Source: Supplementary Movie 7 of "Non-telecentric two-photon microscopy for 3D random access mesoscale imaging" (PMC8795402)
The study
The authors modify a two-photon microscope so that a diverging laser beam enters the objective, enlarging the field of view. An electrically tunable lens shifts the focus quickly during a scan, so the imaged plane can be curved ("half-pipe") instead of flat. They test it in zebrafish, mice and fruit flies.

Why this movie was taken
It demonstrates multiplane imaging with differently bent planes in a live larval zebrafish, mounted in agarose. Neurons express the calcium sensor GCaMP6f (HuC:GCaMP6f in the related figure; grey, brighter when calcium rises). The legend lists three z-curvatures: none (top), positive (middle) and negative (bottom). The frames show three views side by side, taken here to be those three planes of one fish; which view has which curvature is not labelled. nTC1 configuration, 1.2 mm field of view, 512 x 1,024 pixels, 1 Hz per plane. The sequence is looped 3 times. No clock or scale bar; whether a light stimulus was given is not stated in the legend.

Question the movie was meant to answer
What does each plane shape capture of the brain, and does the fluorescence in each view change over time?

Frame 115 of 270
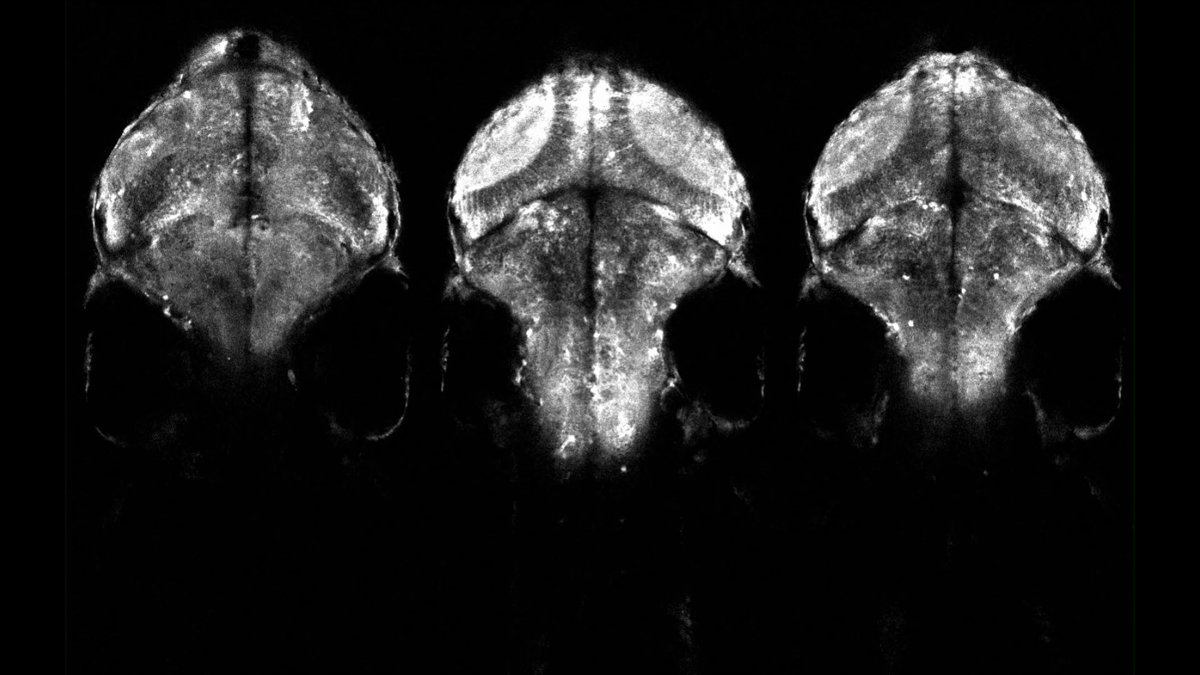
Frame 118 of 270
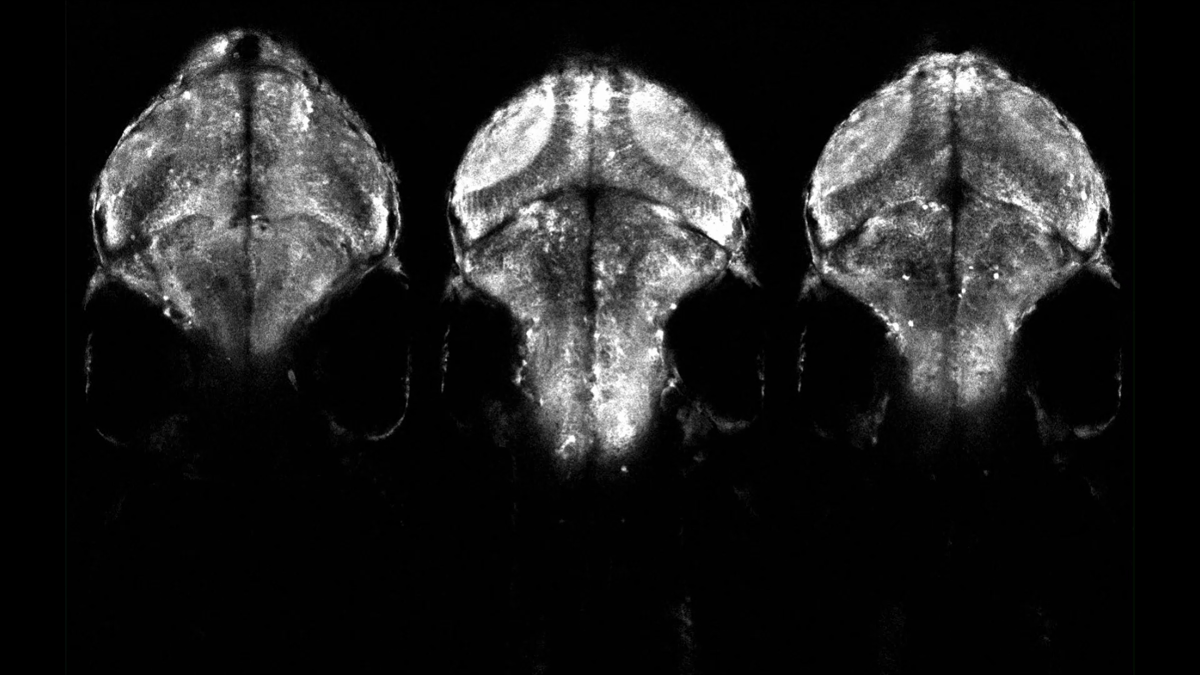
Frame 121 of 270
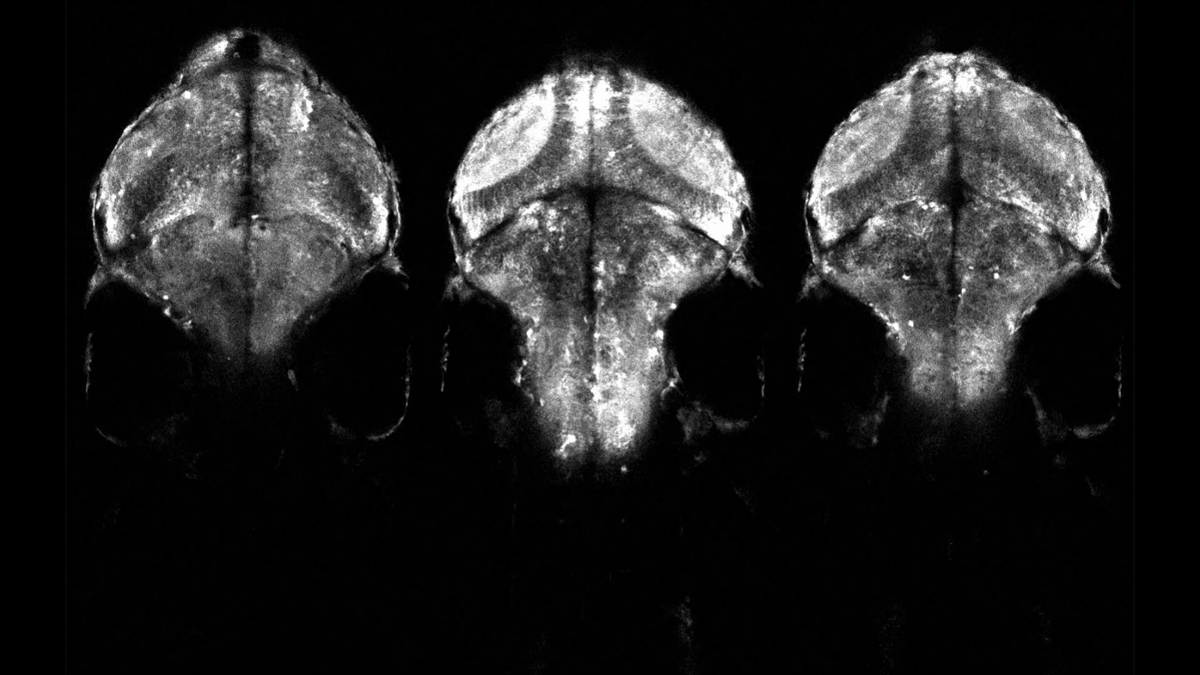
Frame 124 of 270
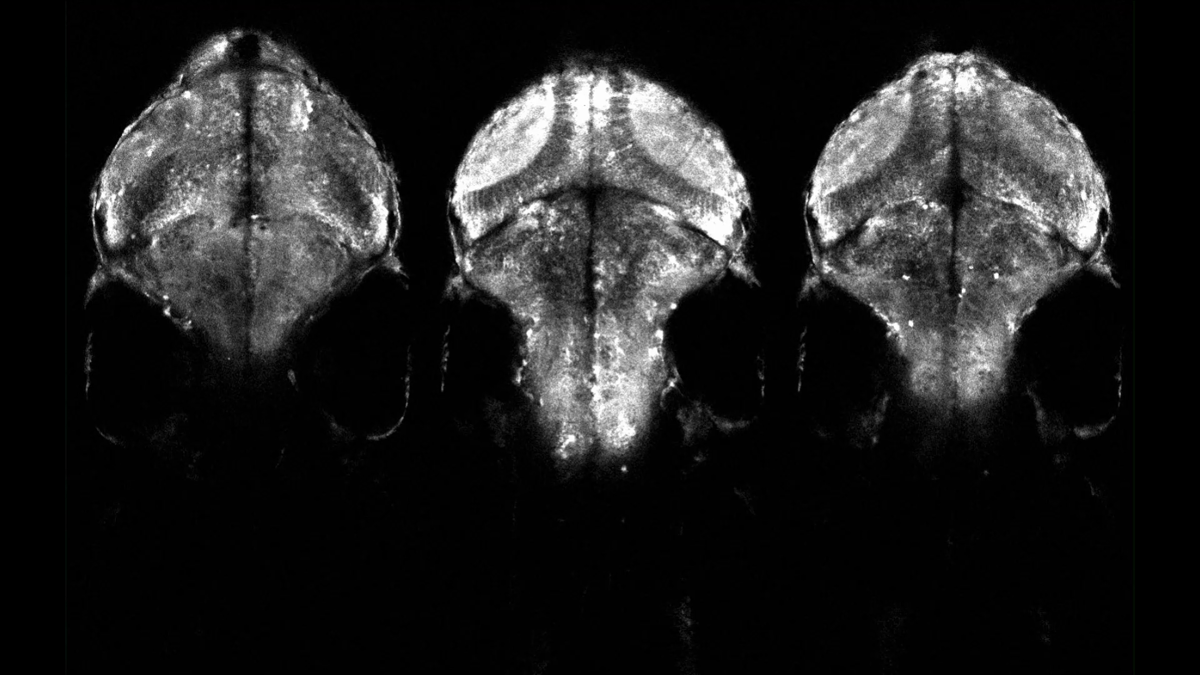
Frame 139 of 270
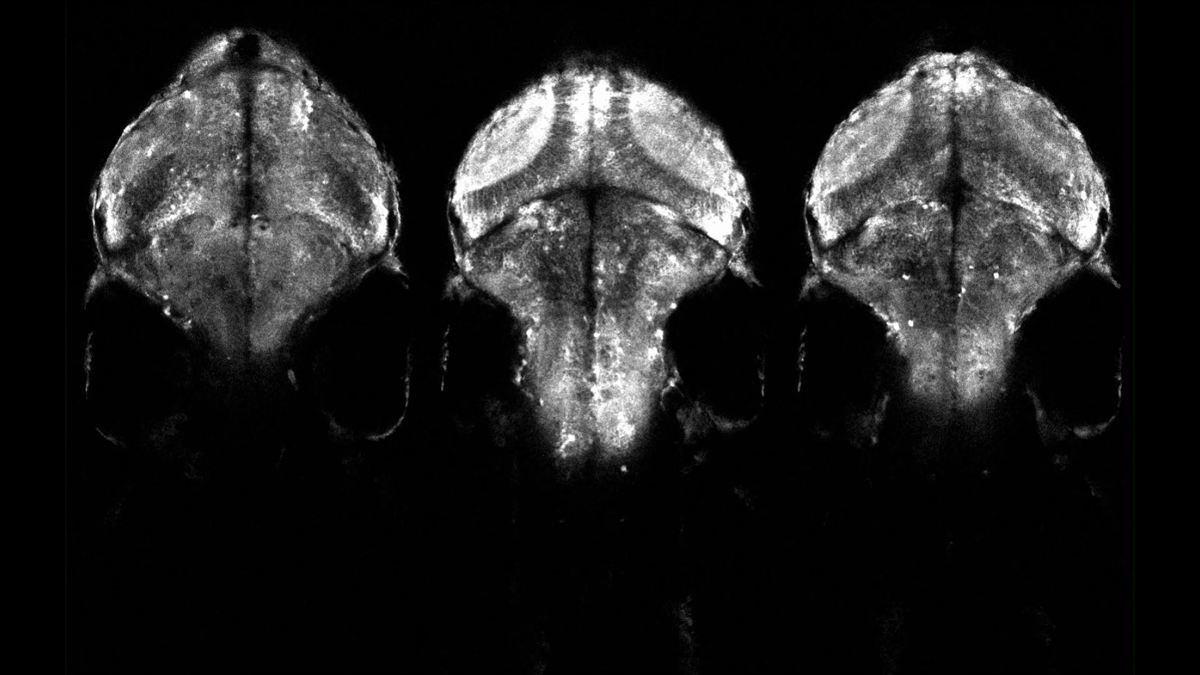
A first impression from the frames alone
Both hindbrain bursts may start opposite the cerebellar group and swing to the group's side within a scan. In the frames, the flat plane favours the side opposite the cerebellar group at 115 but the group's own side at 142. One fixed plane reversed its bias, so different planes cutting different tissue cannot be the whole explanation. If planes are scanned left, middle, right, the first plane to catch each burst (flat at 115, middle at 142) favours the opposite side. The next plane sampled leans toward the group's side, slightly in the deep plane at 118 and clearly in the flat plane at 142. This could be a handover between the two hindbrain halves about one second after onset. Hindbrain populations that bias turns left or right are known in larval zebrafish, but the scan order is inferred, there are only two bursts, and the rear hindbrain of the middle view at 118 still favours the opposite side.

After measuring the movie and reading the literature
Hindbrain side-switch is mostly a slow-scan illusion
In one fish, two hindbrain bursts seem to swing from one side of the brain to the other mainly because the laser takes about a second to sweep from left to right across each view and so catches the two sides at different moments of a largely two-sided burst.

The side reversal is in the pixels, but it is best read as the timing of the laser, not a handover between brain halves.

What cannot be tested comes first. This is one fish with 2 bursts, no line timestamps and no tail record; the two other movies opened cannot show the effect. The loop has 19 distinct samples.

Seen: in mirrored masks the right view favours the right hindbrain at frame 115 (0.200 against -0.009) and the left at 142 (0.219 against 0.097), with noise about 0.01. Different tissue in different planes cannot reverse one plane, as the first reader said.

What was missed is that the halves of a view are not imaged together. The paper bends the plane with the slow y-mirror and draws that bend across the head, so the slow axis is left-right. At 2 ms per line a view takes about a second, and mirrored hindbrain regions are about 0.3-0.4 s apart, on a signal that decays with a time constant near 1.1 s.

Tissue movement supports this order. Displacement occurs in 3 of 19 samples: at the right edge of the right view at 115, continuing at the left edge of the left view at 118, and starting partway across the middle view at 142.

A model with equal strength on both sides, fitted to 30 hemisphere values, was best of 18 scan orders in exactly this order (R2 0.970; next 0.866). Fitting one burst and predicting the other favoured line timing in 2 of 2 cases (0.870 and 0.965, against 0.790 and 0.812 without). A handover model without line timing reached 0.922 with more parameters and a worse AICc by 36; adding handover to line timing gained nothing.

Evidence against: only 8 of 12 predicted signs agree. All 5 large differences do, but 4 late, near-noise differences in burst 1 lean right instead. The rear hindbrain is also stronger on the right in 2 of 2 bursts (for example 0.035 against 0.084 at 118). These are not a swing, and tilt or motion could cause them. Whether the bursts are swims is inferred.

The parts of the source inspected do not report the asymmetry. The principle is known as the rolling-shutter effect, and known turn-biased hindbrain populations act over seconds. Observation confirmed, handover not supported: an acquisition artefact for the main effect in these 2 bursts.

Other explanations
1. True opposite-to-same-side handover (about 4%). For: 2 of 2 bursts show the sequence, and a handover model without line timing fits fairly well (R2 0.922). Against: worse AICc by 36 than symmetric line timing with fewer parameters, and no added value once line timing is included.
2. Two bursts with different or sustained laterality (about 4%). For: late burst 1 and rear hindbrain lean right. Against: constant side bias per burst gives 0.864 without line timing, and 0.972 against 0.970 with it.
3. Different planes cut different tissue as sole cause (under 1%). Against: one view reverses by itself. It may set gains between views and the rear right excess through tilt.
4. Motion or focus makes the brightening (about 2%). For: motion occurs in all 3 samples of strong brightening. Against: brightening lies in lateral hindbrain structures, and weaker elevation outlasts detectable displacement (121, 145). It may distort amplitudes.
5. Splice, loop or codec fault (under 1%). Against: regular holds and identical loops.

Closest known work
Nearest for the explanation: PMC13289718 (opened, passages): sequential row capture distorts images when the sample moves (rolling-shutter effect), in scanning instruments. Same: image position along the slow axis is time. Differs: it concerns motion; here the same timing also affects calcium signals in two hemispheres. Nothing new is left in principle, only this instance.
Nearest for the claimed biology: PMC4841782 (opened, passages): turn-biased left and right hindbrain populations; at a turn the ipsilateral side activates, peaks about 2 s later and decays over 5-10 s. Same region and movement link; differs in time scale and has no opposite-to-same swing in the passages read.
PMC3674334 (opened, passages): lateralised hindbrain activity with partly reversed cerebellar polarity, averaged over 40 s periods; no sub-second swing in the passages read.
PMC6134141 (opened, passages): hindbrain calcium with tail movement in restrained larvae; scan-phase asymmetry not found in the passages read.

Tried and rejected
Line-noise anisotropy to find the fast and slow axes: uninformative after video resampling. A first 8-parameter fit (R2 0.966 with line timing, 0.814 without) was replaced by the 18-way comparison and then by held-out and handover tests. Subpixel shifts by least squares are noisy (quiet SD 0.17 px) and biased by brightening, giving implausible values in caudal rows at 142. Movies 5 and 6 could not test recurrence. Evidence against my reading is kept: 4 of 12 sign predictions missed, the rear-hindbrain right excess, held-out R2 of only 0.870 for burst 2 (against 0.790 without line timing), and a handover model at 0.922.

